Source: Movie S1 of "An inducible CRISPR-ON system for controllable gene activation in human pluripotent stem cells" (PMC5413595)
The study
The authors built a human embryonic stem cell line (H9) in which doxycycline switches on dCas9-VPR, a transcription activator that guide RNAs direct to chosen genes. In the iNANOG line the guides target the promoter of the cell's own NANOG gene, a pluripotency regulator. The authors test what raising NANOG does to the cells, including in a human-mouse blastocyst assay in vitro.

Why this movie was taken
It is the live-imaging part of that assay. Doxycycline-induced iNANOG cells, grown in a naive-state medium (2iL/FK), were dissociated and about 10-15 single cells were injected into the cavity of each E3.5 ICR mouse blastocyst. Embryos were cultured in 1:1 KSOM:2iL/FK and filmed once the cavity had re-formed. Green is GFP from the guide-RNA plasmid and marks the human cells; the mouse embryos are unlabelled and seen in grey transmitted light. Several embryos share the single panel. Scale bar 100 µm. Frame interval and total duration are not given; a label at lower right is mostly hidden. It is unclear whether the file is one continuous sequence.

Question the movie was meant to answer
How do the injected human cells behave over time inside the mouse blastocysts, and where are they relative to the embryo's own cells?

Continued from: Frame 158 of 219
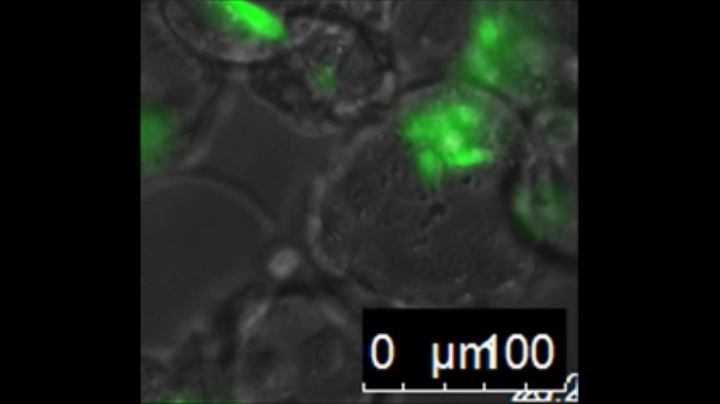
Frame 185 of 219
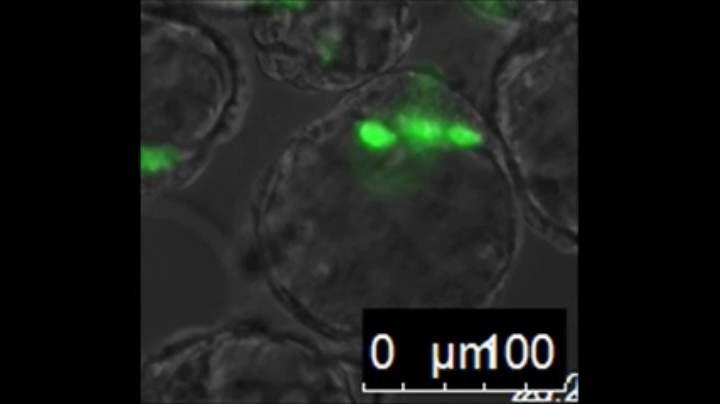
The hatched blastocyst keeps its cavity pressurised, and its human cells loosen into a row where host tissue meets fluid. The embryo appears to widen early from about 110 to 126 µm, then holds near 130 µm. Continued trophectoderm pumping against a wall freed from the zona would explain this, although refocusing probably adds to the early jump.

The human mass first resolves into two rounded cells or clumps, which then separate. After a marked focus change, a spindle-shaped part points toward the wall, and finally three bright bodies span about 60 µm along the cavity. Weakening adhesion and wall attachment could string them out; rolling could too, and division is not resolved. My picture of a lasting compact mass was too simple.

Behind the row, granular, mostly GFP-negative tissue fills the cap beneath the wall, probably inner cell mass. The bright human cells thus seem to lie on its cavity surface. At the cap's outer edge, a rounded GFP-positive body about 15-17 µm wide sharpens and then dims; it could be a human cell in host tissue or one pressed against the outside, so mixing stays unproven. A GFP-positive body about 6 µm wide also shows briefly near the opposite wall, perhaps a fragment. Once the embryos draw apart, a bright sphere like the one at the shared wall lies inside the right neighbour, so the earlier detached cell can no longer be claimed for this host.

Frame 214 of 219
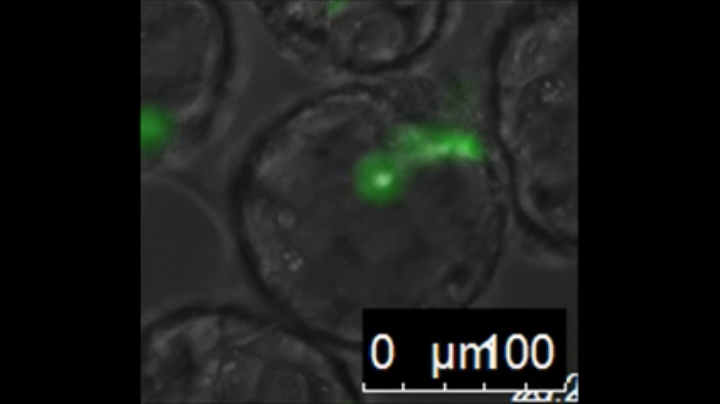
The hatched blastocyst holds its cavity at about 130 µm, so its trophectoderm is probably still sealed and pumping, while its human cells split into an adherent band and rounded cells facing the fluid. The band's two bright bodies become continuous, about 45 µm long, reaching the wall along the cavity side of the granular cap. Adhesion to each other and to host tissue would hold them there.

Below the band, a rounded cell shifts about 10 µm into the cavity; cell rounding and loss of adhesion could do this, though rolling could too. Its roughly 25 µm halo and small bright core suggest a defocused sphere rather than growth. The haze beneath the earlier row was probably this cell, which sharpens there early in the interval, so I undercounted.

A bright sphere beside it, 13-15 µm across, vanishes in one step near frame 211 and is still absent at the end of the interval; lysis or leaving focus are both possible. Faint, granular GFP persists toward the cap's outer side, where the rounded body lay before, from a deeper human cell or a fragment, so integration remains unproven.

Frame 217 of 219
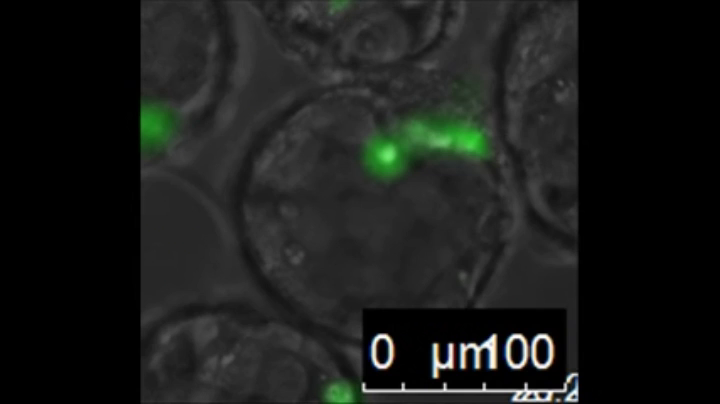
The human cells are staying together at the cavity surface of the host tissue, and the rounded cell has not gone free into the fluid. In one step after no change, it returns about 9-10 µm toward the band relative to the embryo and now sits against its end. My earlier reading of it losing adhesion therefore looks too strong: a remaining contact could have held it or drawn it back, although embryo rolling could move it both ways. Its halo narrows to about 21 µm around a brighter core, which fits sharper focus better than real shrinkage.

The band keeps its length of about 45 µm and its end at the wall, so its anchorage looks stable. The blastocyst holds its size, consistent with a sealed trophectoderm. GFP within the granular cap stays faint, so integration remains unproven.

A rounded GFP-positive body, about 15 µm across, comes into view at the lower neighbour's edge, probably carried there by embryo movement.

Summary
Trophectoderm pumps ions and water into each mouse blastocyst, while the injected human cells depend on adhesion to one another and to host tissue. The frame interval is unknown and the picture changes only about every third frame, so times are frame numbers. At frame 1, human cells in the left central embryo were already clustered, and by frame 13 they had drawn back while a thin strand to the wall lengthened. From frames 19-36 the embryo herniated through its zona and human cells passed out with host tissue. The vesicle inflated (frames 47-93), the part left inside the zona shrank with one pause (frames 103-130), and the embryo was free by frame 133. Cavity pressure and wall tension probably drove this and rounded the freed embryo, which reached about 130 µm across. Its human cells were a wedge at frame 106, loosened into a row by frame 185, and ended as a band with an adjoining rounded cell on the cavity side of granular, probable inner cell mass tissue (frames 214-217).

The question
The movie answers this partly. Human cells persisted to the end as GFP-positive groups that repeatedly changed contacts, travelled with the hatching embryo and lay largely between host tissue and cavity (frames 62, 106, 217). Some left their hosts (frames 19-36), and one large cell vanished from view at frame 59 and another at frame 211, by lysis or loss of focus. GFP-positive area fell roughly tenfold over the whole field; bleaching, plasmid loss, cell loss, focus and embryos leaving the field could all contribute. Contact with host tissue is clear. Integration is not: the best candidate is a rounded GFP-positive body at the cap's outer edge (frames 176-185), with faint GFP there to the end, but it could lie outside or be a fragment. A sphere followed at the far wall after frame 106 may belong to an overlapping neighbour. The paper's other movies show fixed E4.5 embryos described as having human cells in inner cell mass, trophectoderm or both. A single focal plane without lineage markers cannot show this or fate, and without uninduced cells nothing here can be assigned to NANOG.

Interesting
1. Several hosts herniated (frames 19-36, and another from about frames 71-78), and some carried human cells out, while in that later one most of the human wedge stayed behind. Injection holes could cause this, but most hatching or hatched uninjected mouse blastocysts also took a figure-of-eight form, usually near the inner cell mass [PMC5383253], and the paper's embryo without human cells has the same shape. The herniation is well supported, the cause open. Compare uninjected, sham-injected and laser-opened embryos, counting donor cells.

2. The surviving band lay on the cavity face of the probable inner cell mass (frames 185-217), where primitive endoderm normally forms. The cells could be sorting there through mismatched adhesion, adopting that fate, or simply settling where they landed. The position is moderately sure; fate is unknown. Use confocal stacks with human nuclear antigen, NANOG, SOX17 and E-cadherin, with and without doxycycline.

3. A thin strand joined the human mass to the opposite wall from frame 1 to about frame 41, lengthening from roughly 10 to 25 µm by frame 13. It lost GFP sooner than its transmitted-light outline. Since it bridged the gap before the gap widened, a tether drawn out by retraction is more likely than a new protrusion, though not proven. Image membrane and actin reporters in separate human and mouse labels, then cut the strand by laser and measure recoil.

